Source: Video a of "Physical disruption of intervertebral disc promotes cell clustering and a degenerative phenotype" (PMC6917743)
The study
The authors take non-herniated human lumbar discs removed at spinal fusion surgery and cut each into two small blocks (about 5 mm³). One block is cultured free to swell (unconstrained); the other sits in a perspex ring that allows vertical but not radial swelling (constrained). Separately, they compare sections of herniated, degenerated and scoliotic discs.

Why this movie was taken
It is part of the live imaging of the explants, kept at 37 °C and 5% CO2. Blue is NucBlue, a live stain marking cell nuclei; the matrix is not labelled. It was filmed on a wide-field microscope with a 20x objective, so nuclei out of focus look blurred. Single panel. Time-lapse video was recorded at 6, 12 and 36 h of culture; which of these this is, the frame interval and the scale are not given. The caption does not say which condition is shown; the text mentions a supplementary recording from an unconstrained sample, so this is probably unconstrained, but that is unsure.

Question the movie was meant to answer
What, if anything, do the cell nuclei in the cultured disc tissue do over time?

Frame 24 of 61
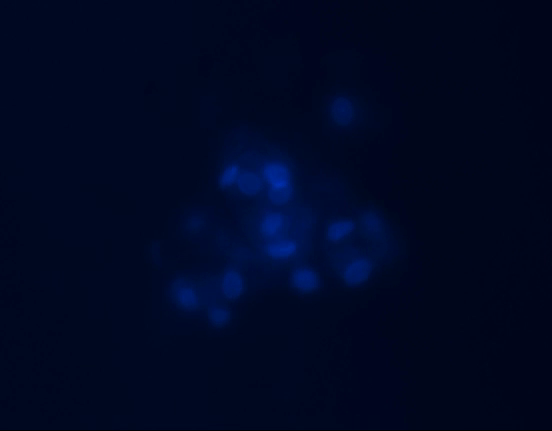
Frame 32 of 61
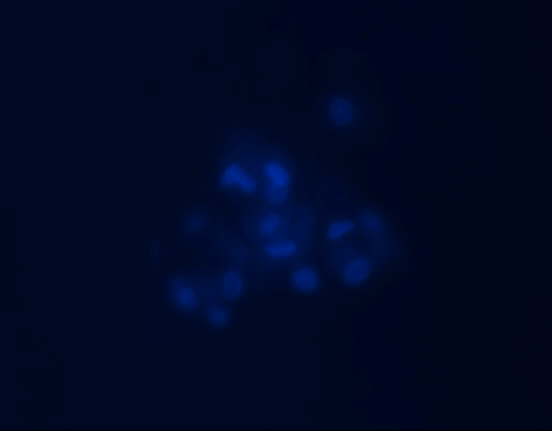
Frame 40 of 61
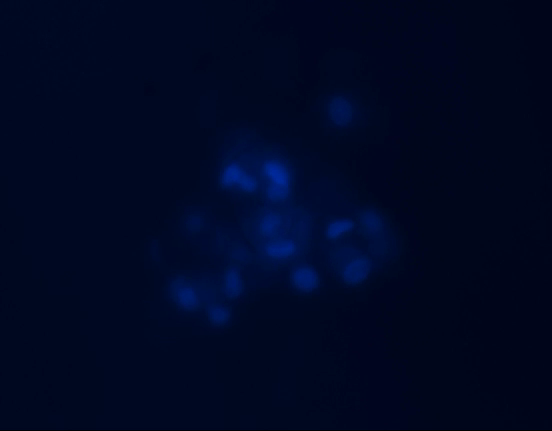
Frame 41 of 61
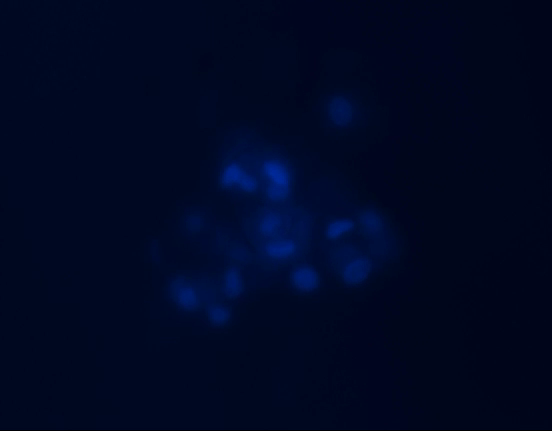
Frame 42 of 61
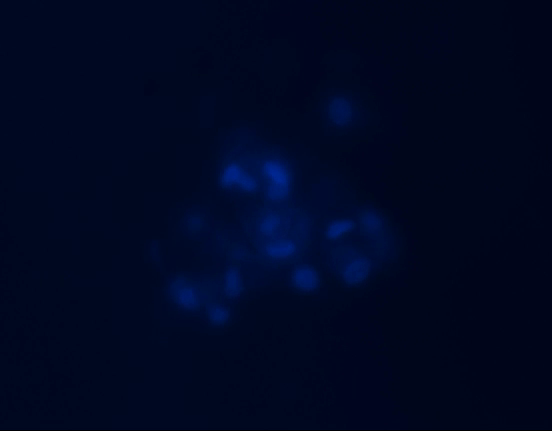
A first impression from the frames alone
Nuclei flatten onto the rims of dim rounded bodies, as if swelling cell contents push them aside. Seen: the bar forms at the lower rim of a faint rounded area and the upper central nucleus lies at its left side. The right-hand ellipse and the later wedge face each other across another such area. Between frames 19 and 21 the bar shifts slightly away from its disc and the right-hand ellipse slightly away from its own, in opposite directions, so drift or stage movement cannot explain both. The flattened sides face the dim areas, and the dim areas become easier to see as the nuclei fade. Known: vacuoles or swollen cytoplasm can push a nucleus into a peripheral bar or crescent, and freed disc tissue takes up water and lowers the osmolarity around its cells. Inference: osmotic vacuolation, or oncotic swelling and blistering of stressed cells, may cause the narrowing. This would explain the different angles, the one-sided loss of width, the preserved length and the lack of recovery. Out-of-focus nuclei could also produce the dim areas.

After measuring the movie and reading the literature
Disc cell nuclei narrow one by one
In one cluster of living human spinal-disc cells, 5 of 14 tracked nuclei (a sixth by outline only) suddenly become narrower at different times, 4 of the 5 mainly by pulling in one side, but whether swelling contents, cell death or turning causes it cannot be told from this movie.

The tests that would name the cause cannot be run: there is no membrane dye, phase channel, z-stack, unexposed or constrained control, or time scale. The growth test that could be run came out against swelling, in one group.

What is seen. In a nearly stationary cluster from an unconstrained disc block, 5 of 14 followed nuclei narrow stepwise along one axis, by about 21-36%; a sixth, top-left, does so by outline only. Central lower and right upper change between frames 19 and 20; the top-left's neighbour, left-lower and right lower follow later. Length falls by less than 10% in the four where it was measurable. None lastingly re-widens. The bottom nucleus keeps its shape. Not all change is of this type: far-top shrinks late on both axes, upper central narrows slowly, and two nuclei widen slightly before narrowing.

Is it real? At frames 19-20 the field moves 0.3 px or less, sharpness is steady, and stain is conserved to about 1% in both fast events. The slow events were not shown to conserve it.

Which side? Four of five retract mainly from one side, three clearly; left-lower narrows from both. The retracting side faces a nearby dim area, not always the cluster centre. The first reader's geometry is therefore largely right.

Does something push? In the right group the outer span goes from 64 to 61 px while the inner gap opens from 22 to 35 px, so the gap is lost nuclear width, not outward growth. The central dim area keeps its relative brightness. Yet central lower and right upper shift 1-2 px outward, the latter a frame before it flattens, and a pocket beside it darkens beforehand. A clear vacuole in a rigid capsule remains possible, at about 25%. Reported vacuole loss under hypotonic stress and nuclear dilatation in oncosis lean against it.

Other readings. The authors call this rotation. Whole-cluster turning is under one degree by a four-nucleus fit. Single nuclei turning edge-on would keep stain and length, but chance turning should widen some, and none of 14 does so lastingly. I favour collapse of nuclei in stressed or dying cells, about 45%; death and any role of light are untested.

Standing. The paper's text, five figures and two documents contain no measurement of nuclear shape. Nearest opened work is drug-induced nuclear condensation in Hoechst-stained neurons. What is left as new is the sudden, mainly one-sided narrowing in a live disc cluster, from one movie; Video b, 0 of 4, is a weak control.

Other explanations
1. Vacuole or swollen contents push the nucleus (first reader), about 25%. For: 4 of 5 retract mainly on a side facing a dim area; central lower and right upper move 1-2 px outward, the latter one frame before it flattens; a dark pocket nearby deepens beforehand. Against: no outward growth in the 1 group measured, central dim signal unchanged, left-lower narrows from both sides. A clear vacuole in a rigid capsule escapes these tests.
2. A flattened nucleus turns edge-on, nearest to the authors' 'rotational movement', about 18%. For: length and stain kept, width falls. Against: 5 of 5 narrow and 0 of 14 lastingly widen; one edge often stays put; whole-cluster rotation under 1 degree over frames 12-42, but from a fit to only four nuclei, two of which later narrow.
3. Light damage from the DNA stain: a possible cause of the leading explanation, not scored separately. Control nucleus signal 113 to 47 shows fading; no unexposed control.
4. Defocus, drift, bleaching, compression, about 5%: against it checks. Slow overall shrinkage of dim nuclei (far-top, upper central) could partly be this.
5. Other (contractile pull, neighbour pressure), about 7%.

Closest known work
Nearest opened: PMC3599614 (at search words), Hoechst time-lapse of neurons; staurosporine shrinks nuclei to 41% of starting area by 6 h, Hoechst imaging alone leaves area unchanged. Same: live condensation of stained nuclei. Differs: drug, neurons, hourly frames, no one-sided narrowing. It argues against Hoechst imaging alone being enough.
PMC6917743 (source, opened): same movie, read as cell rotation, no narrowing reported.
PMC4284736 (at search words): light-induced necrosis gives small condensed nuclei by 1 h; differs: added photosensitizer, HeLa, fixed time points.
PMC4372376 (at search words): oncosis with blebs and nuclear dilatation, opposite to the shrinkage here.
PMC5593684 (at search words): notochordal disc cells have large vacuoles, reported to be reduced by hypotonic stress; leans against osmotic vacuole growth, but these are adult human discs.
PMC6771309, PMC3691548 (not opened, abstracts only): nuclear volume as pressure gauge; chondrocyte volume under hypo-osmotic challenge.
Left as new: the sudden, mainly one-sided, asynchronous narrowing in a live human disc cluster. Ten searches of open-access titles and abstracts did not find it.

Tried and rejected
- Direct tracking of dim-body boundaries: jumps of 5-10 px or more; replaced by the outer-edge span of the right pair.
- Threshold segmentation merges touching nuclei, so the jumps in a check for the central pair and top pair are merge artefacts; replaced by contours, edge profiles and watershed.
- Watershed still fails for top-left, its neighbour and the lower top-right nucleus; top-left therefore stays outside the measured count.
- Edge fits for left-lower in a check missed a narrowing seen by eye; two area-based measures find it.
- Edge profiles of the third right nucleus and the far-left one were too noisy to use.
- 'All faces retract toward the cluster interior', in my first draft: withdrawn, the top-left's neighbour does not.
- Late rise of dim areas relative to control: the divisor fades faster.
- Two collapses in one frame as a common trigger: about one in four by chance with six events in 61 frames (inference).

